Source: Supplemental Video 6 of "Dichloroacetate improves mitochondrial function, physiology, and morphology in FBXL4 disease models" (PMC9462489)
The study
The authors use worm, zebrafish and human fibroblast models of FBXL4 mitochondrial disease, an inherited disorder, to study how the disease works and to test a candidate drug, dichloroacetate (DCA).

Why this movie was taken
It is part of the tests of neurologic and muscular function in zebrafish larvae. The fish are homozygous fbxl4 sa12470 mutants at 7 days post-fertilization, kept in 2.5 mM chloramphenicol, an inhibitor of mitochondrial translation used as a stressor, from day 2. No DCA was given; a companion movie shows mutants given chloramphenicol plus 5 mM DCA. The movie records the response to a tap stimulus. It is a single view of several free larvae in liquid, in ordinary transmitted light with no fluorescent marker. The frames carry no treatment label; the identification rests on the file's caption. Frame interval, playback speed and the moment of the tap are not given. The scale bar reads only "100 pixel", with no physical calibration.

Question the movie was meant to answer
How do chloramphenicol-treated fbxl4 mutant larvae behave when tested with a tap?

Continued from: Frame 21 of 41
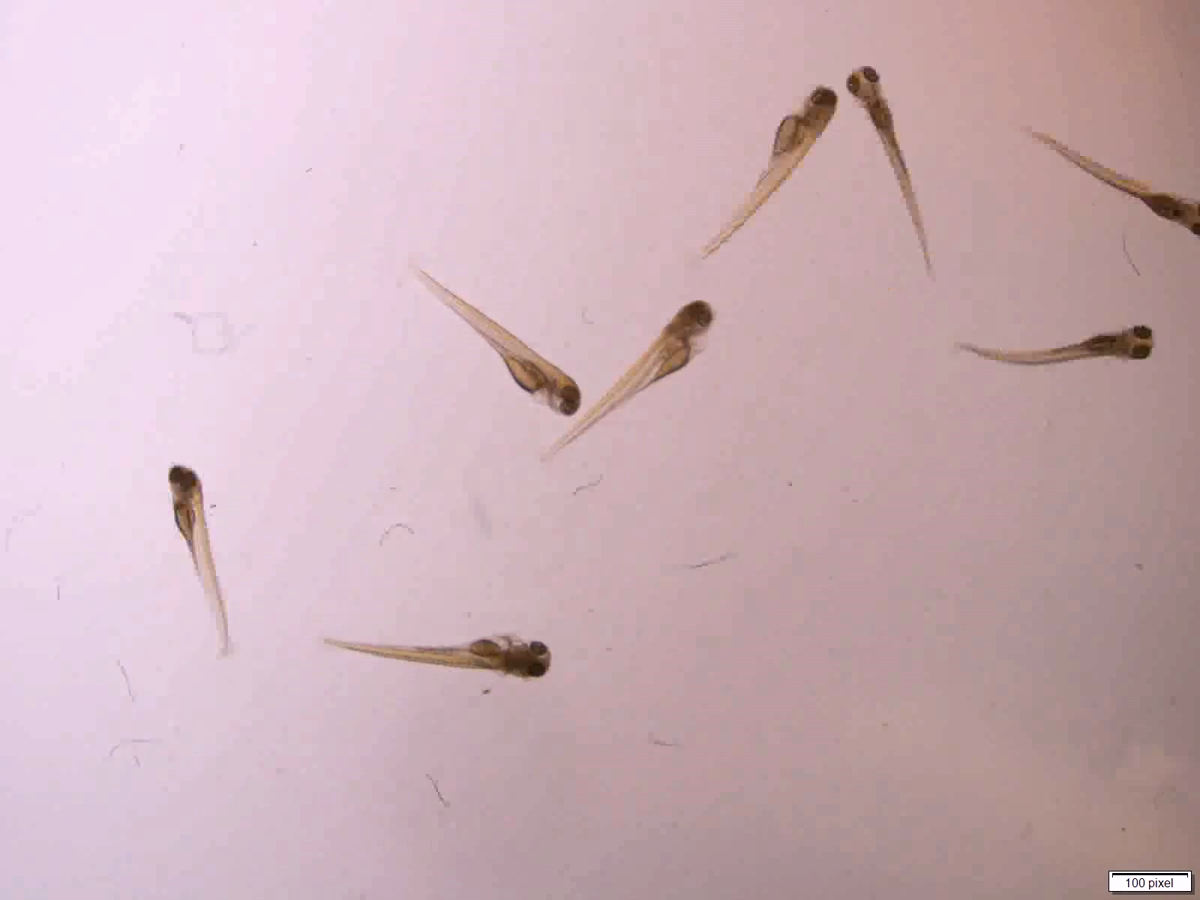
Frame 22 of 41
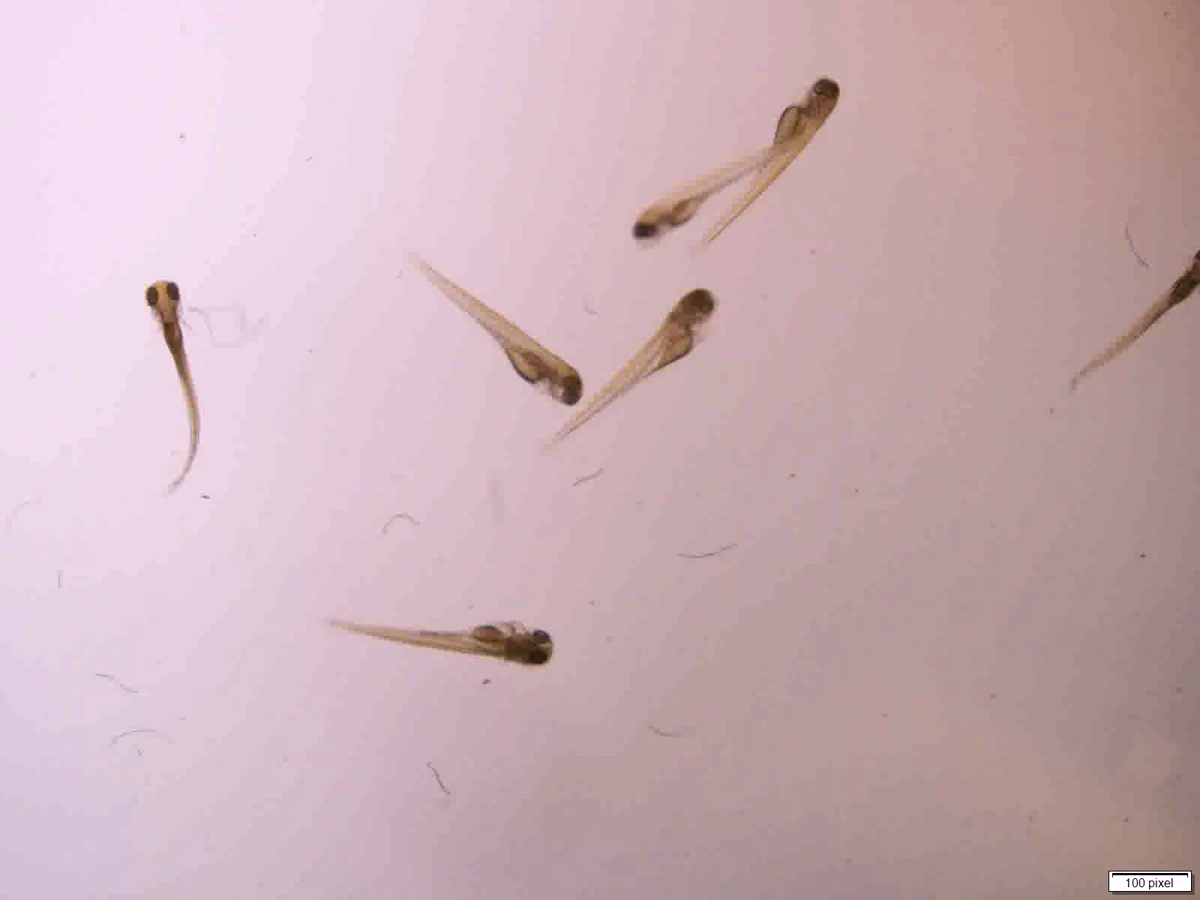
The second burst continues: all four responders move again, so their spinal circuits and trunk muscles still have enough usable energy to repeat swimming. The distant larva advances head first by about one body length, its tail bent, and rolls dorsal side up with both eyes visible. Its tilt in the previous frame was therefore a brief loss of balance, weaker evidence for a lasting deficit than I suggested.

The three scattered swimmers have moved too: one leaves view, one has only its trunk and tail in view, and one now crosses a side-lying larva. I can't match them individually. The crossing larva shows its belly in profile, so posture fails in some active swimmers as well; balance and propulsion are at least partly separable.

The side-lying larva beneath or above it does not bend, which makes its earlier head swing more likely a push or wake, though they may differ in depth and never touch. The other two side-lying larvae and the lowest one move little beyond the dish's shift.

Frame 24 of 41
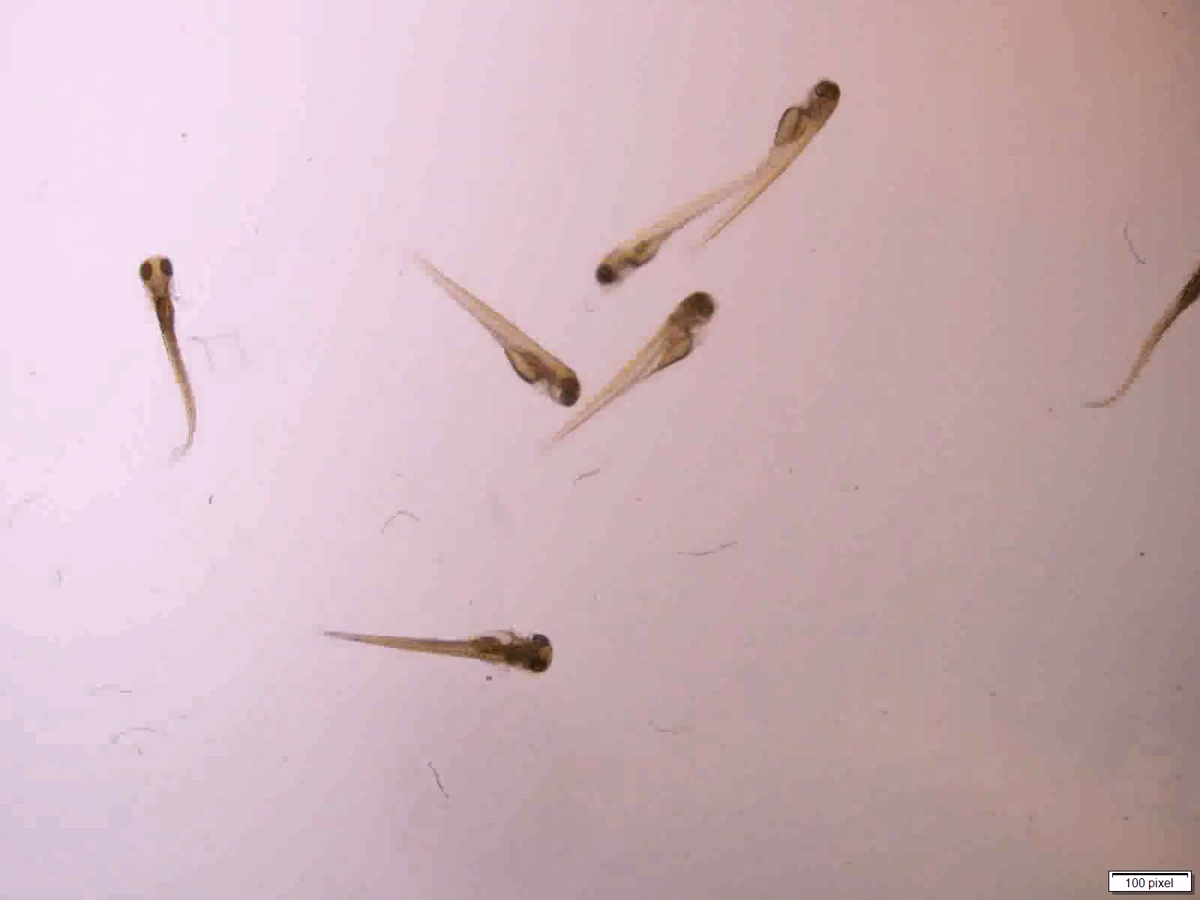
The second burst is weakening but not over: three larvae still swim, each covering less than a full body length. The larva crossing its side-lying neighbour advances head first by about a third of its length, belly still in profile, so its trunk keeps producing thrust while balance lags. The distant larva, still dorsal side up, gains only about a tenth, with its tail tip hooked as in a tail beat. The one at the edge bends its tail in a new shape, showing active trunk muscle. The identical image just before is probably a duplicate frame, so I don't count it as a pause. Smaller advances could reflect fatigue or simply the normal end of a bout.

The lowest larva rolls part of the way toward dorsal side up, its belly mass more hidden under the trunk, without advancing. Nearby debris barely shifts, so this is probably a weak postural effort: in healthy larvae a roll tilt evokes a slight trunk bend near the swim bladder that restores upright posture without swimming (PMC10006170). No such bend is resolved here.

The three side-lying larvae stay straight and silent, even the one overlapped.

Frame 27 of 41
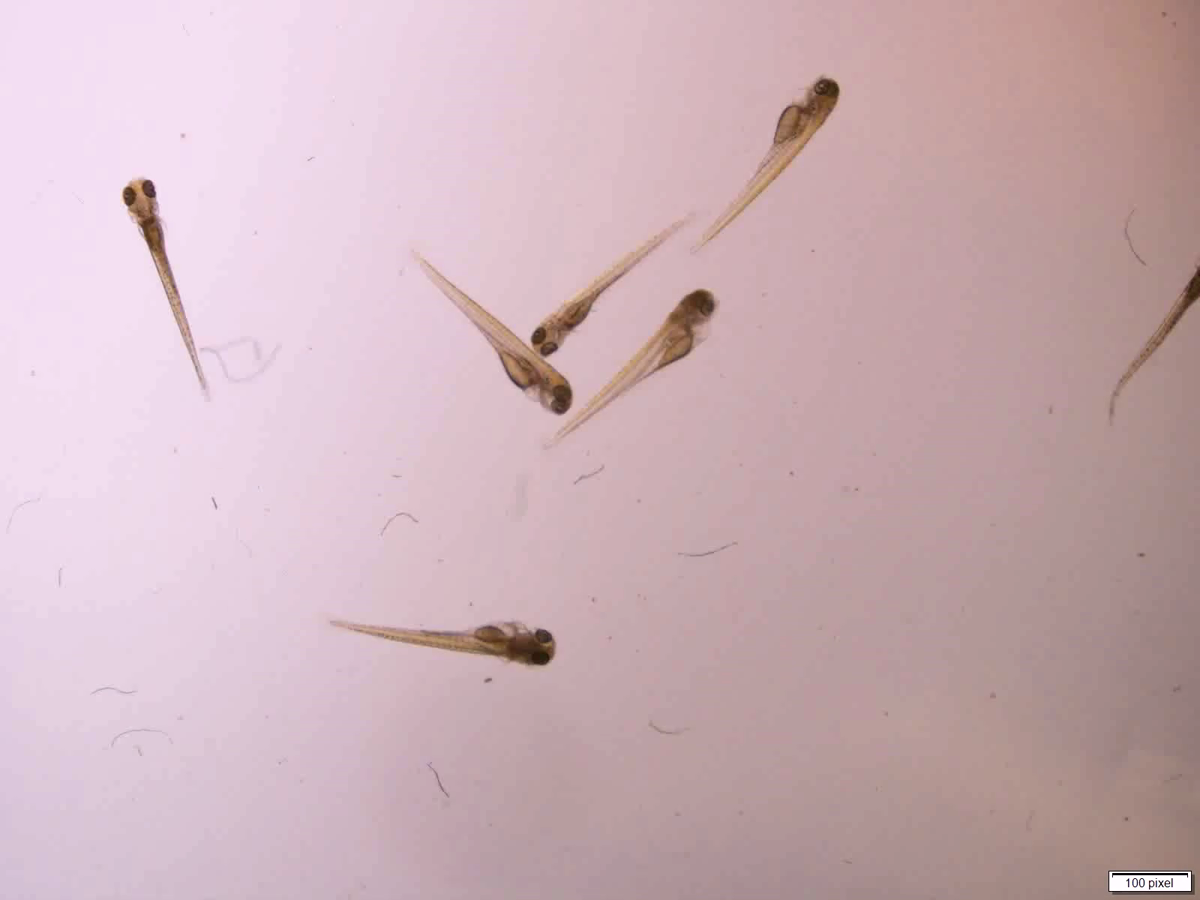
The swimmers are still driving alternating tail beats, so the second burst is not simply fading, as my last note suggested. The distant larva advances by about a third of its length, then hardly moves as its tail tip hooks to the opposite side and finally straightens. That fits left-right alternation by spinal circuits, followed by a glide or pause. The edge larva's tail straightens and hooks again. The larva that was crossing its neighbour pauses, swims nearly half a body length with a strong tail curve, then straightens. Both its eyes now show, so it has partly regained balance.

Its head now overlaps the central side-lying larva, whose head swings slightly while its trunk stays straight, probably from a push. If they did touch, skin sensory neurons should have been stimulated, so an ear defect alone would not explain the silence; a central, motor or energetic fault, or death, remains possible. The other two side-lying larvae stay inert, and the lowest shifts slightly without swimming.

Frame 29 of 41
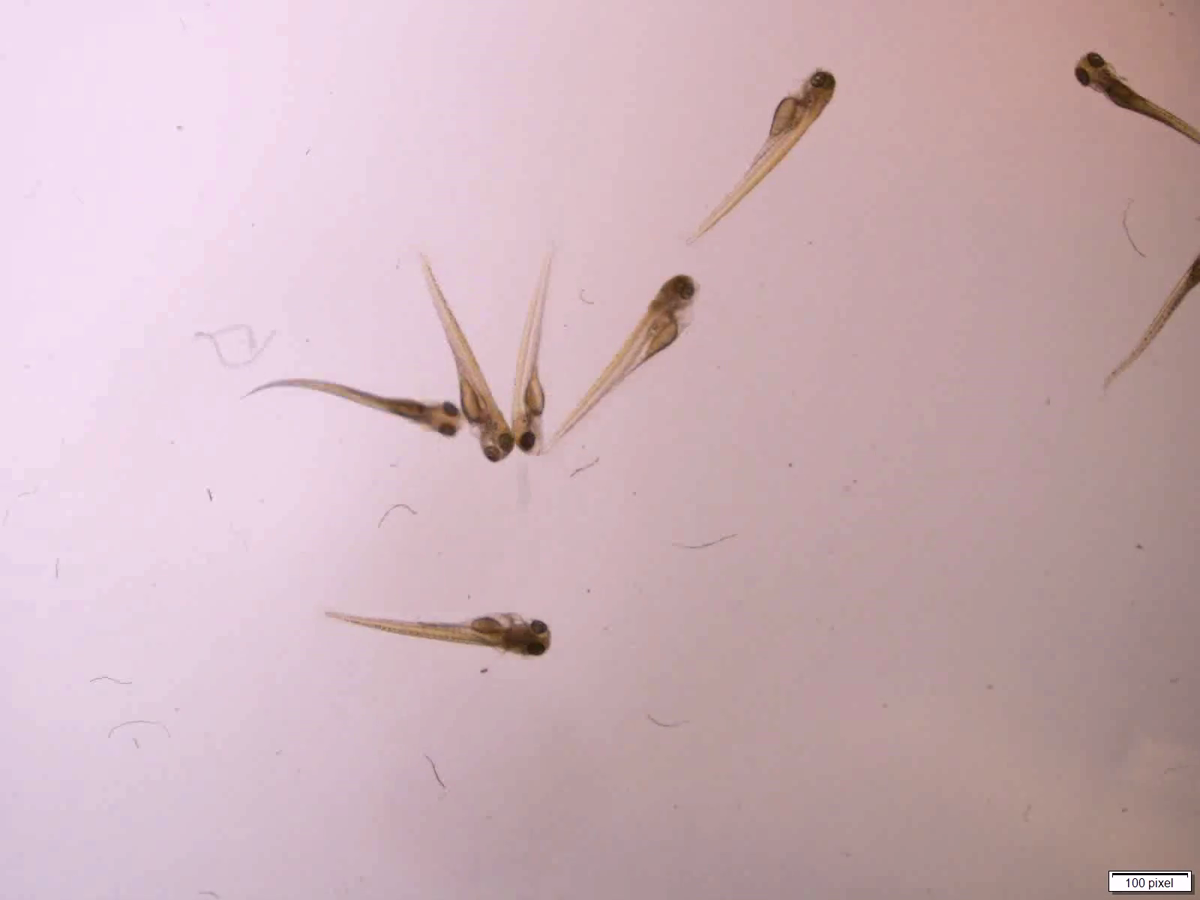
The responding larvae burst into swimming again, probably after a third tap: several move at once as the dish shifts slightly, though no tool is visible. The distant larva makes the longest single-frame advance I can follow so far, nearly two body lengths with a turn of more than 90 degrees. It stays dorsal side up with its tail curved, so two earlier bursts have not visibly exhausted its motor circuits or trunk muscle. Another dorsal-up larva enters head first, and the edge larva's tail has lost most of its hook.

The swimmer that had overlapped the central side-lying larva turns and advances about half a body length, but rolls back onto its side. Its recovered balance was therefore brief.

The central side-lying larva swings its head about its nearly fixed tail and rolls enough to show both eyes, its trunk still straight. With swimmers' heads on either side, a push is likely, but weak righting is possible. Its near neighbour turns slightly; the far side-lying larva and the lowest one move only with the dish.

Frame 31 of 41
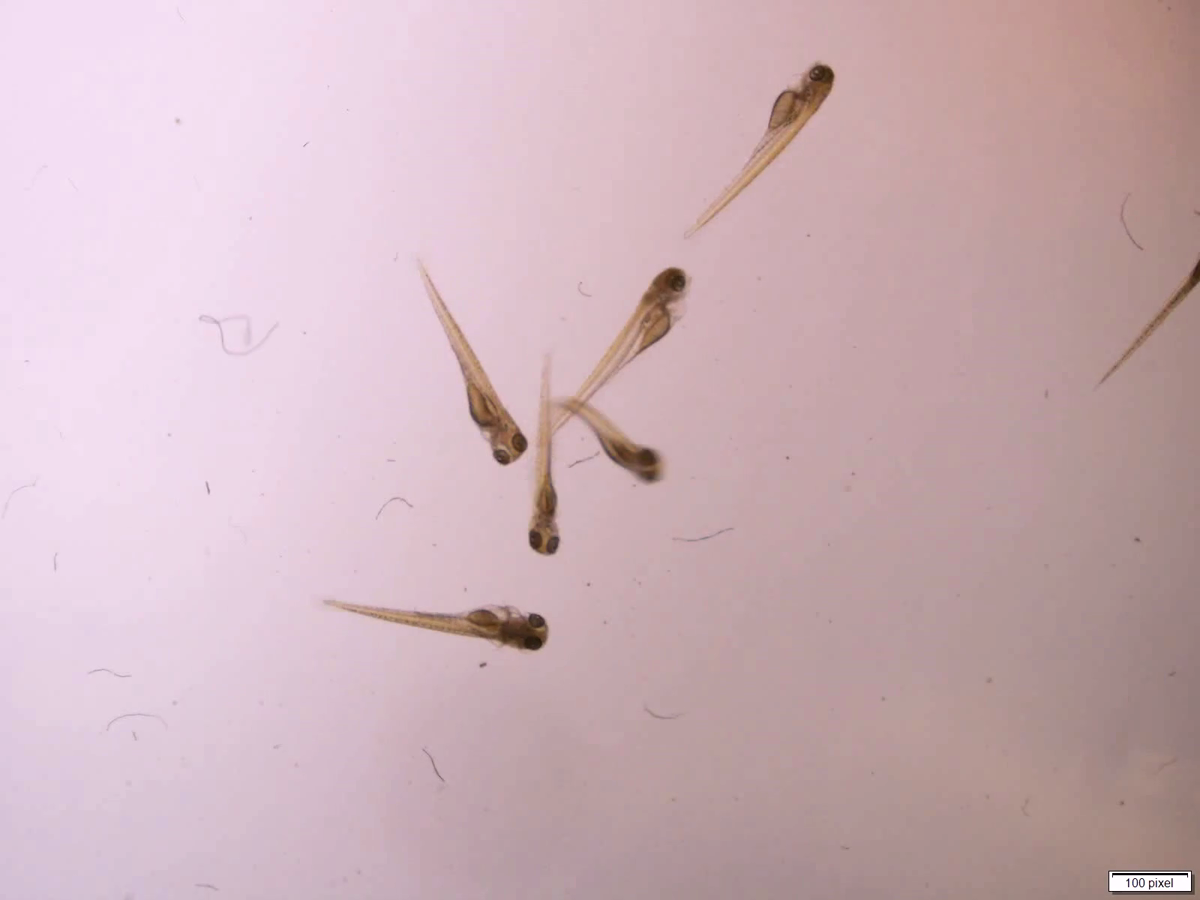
The third burst continues in the responders, so their spinal circuits and trunk muscles still turn stimulation into propulsion. The distant larva swims across the central larva's head, advancing about half a body length, with its tail curved to the same side as before but more strongly. A blurred, strongly curved larva just beyond is probably the same animal after a similar advance, its tail again swept to that side and its body foreshortened as if pitched through the water. Repeated same-side bends fit steering, or tail beats sampled at a similar phase; these frames do not show left-right alternation.

The swimmer that had fallen onto its side now advances head first by about half a body length and rolls up, showing both eyes. Its balance failure is therefore intermittent, and recovers here during propulsion. The newcomer at the edge swims out of view.

The central larva still shows both eyes after being overlapped, but only its head swings slightly and its trunk stays straight. Displacement by passing swimmers explains this better than a startle. The other two side-lying larvae and the lowest one stay inert, moving little beyond the dish's shift, so the split between responders and near-silent larvae persists.

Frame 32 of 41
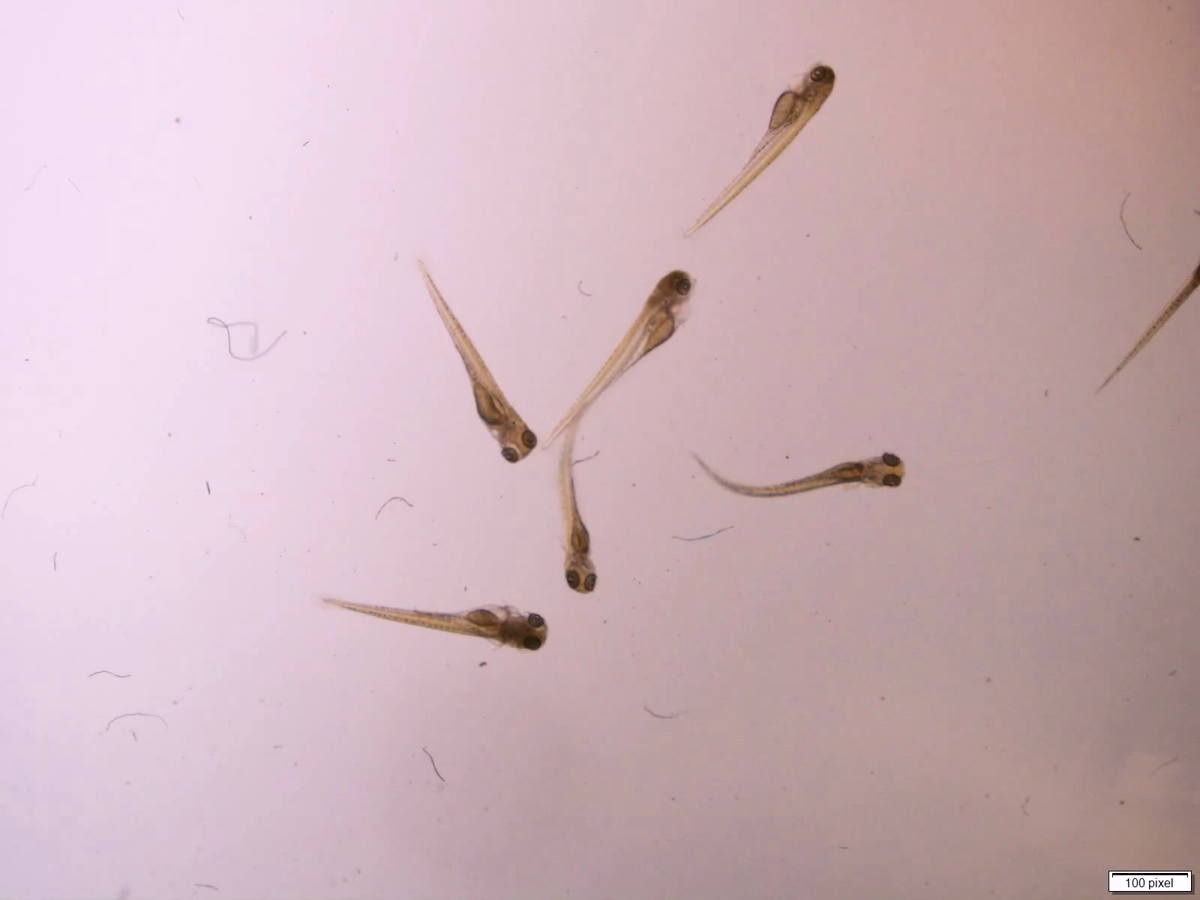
The third burst is still propelling two responders, but with unequal strength. The distant larva advances about one more body length and turns moderately. It is dorsal side up, with both eyes showing, and its tail is now swept to the opposite side from the last few frames, so spinal circuits have switched contraction from one side of the trunk to the other as in an alternating tail beat. It now lies sharp and at full length, which supports my earlier guess that it was pitched through the water rather than abnormally short or bent.

The swimmer that recently recovered from its side moves head first by about a quarter of its body length. It bends gently and stays upright, so its balance holds for now. Nearby debris hardly moves, so swimming explains both advances better than flow. The difference could be muscle energy, neural drive or just bout phase.

The central larva and its side-lying neighbour swing their heads slightly without bending, probably from contact or wake. The far side-lying larva, the lowest one and the edge larva barely move; the edge larva's stillness may be a pause between bouts.

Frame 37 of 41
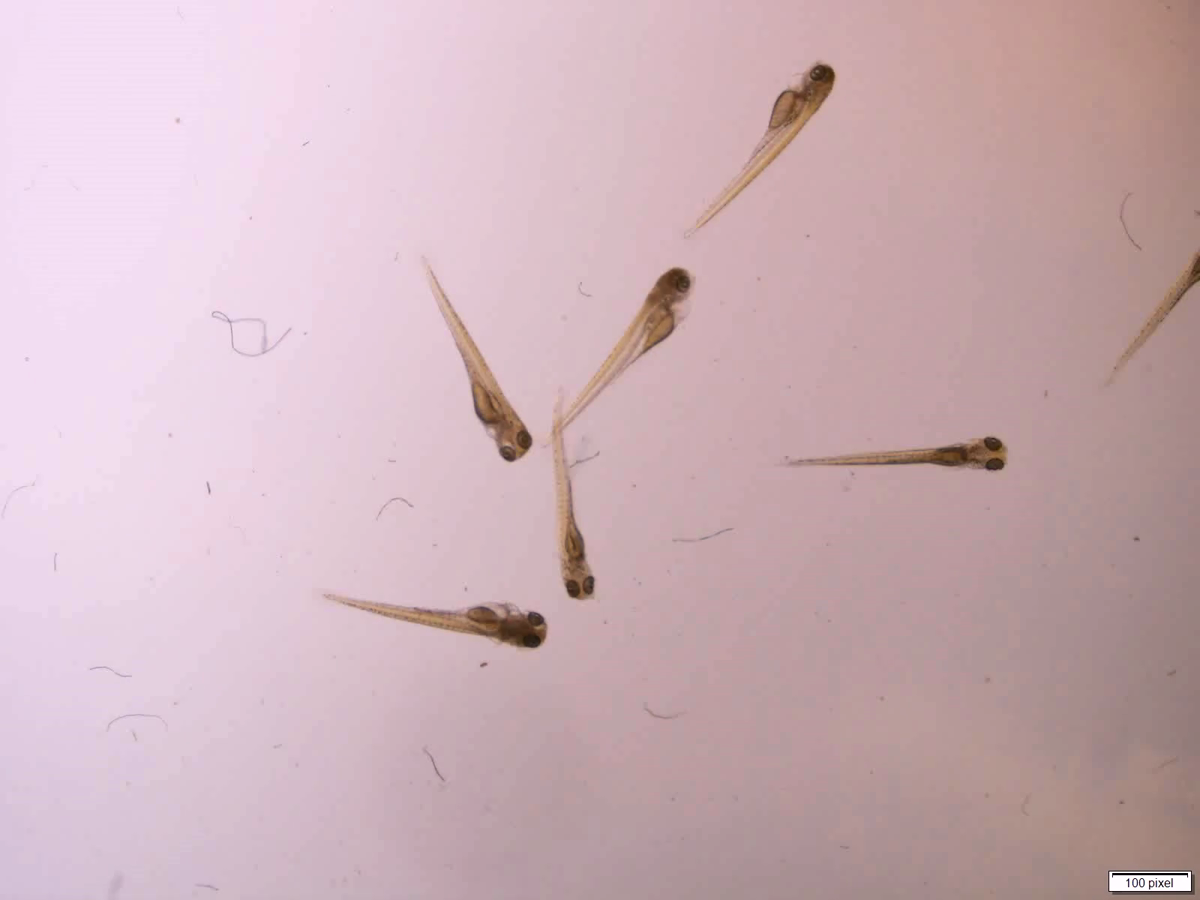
The third burst is ending in an orderly way, so the swimming circuit in these responders can shut off as well as start. The distant larva gains about half a body length in shrinking steps. Its tail sweep flattens, the tip hooks briefly to the opposite side, and it ends straight and almost stationary. That is one last alternating beat as spinal drive fades, then a glide. It stays dorsal side up, so its balance holds as thrust falls. The stop resembles the normal end of a bout in healthy larvae; early fatigue can't be excluded without a frame interval.

The other upright swimmer straightens its bent tail across its neighbour's tail with almost no advance, so its trunk muscle has probably relaxed too. The edge larva moves only slightly.

The overlapped neighbour, the central larva, the far side-lying one and the lowest one do not bend. With the swimmers slowing, their slight head swings have stopped too, which supports pushes or wakes as the cause.

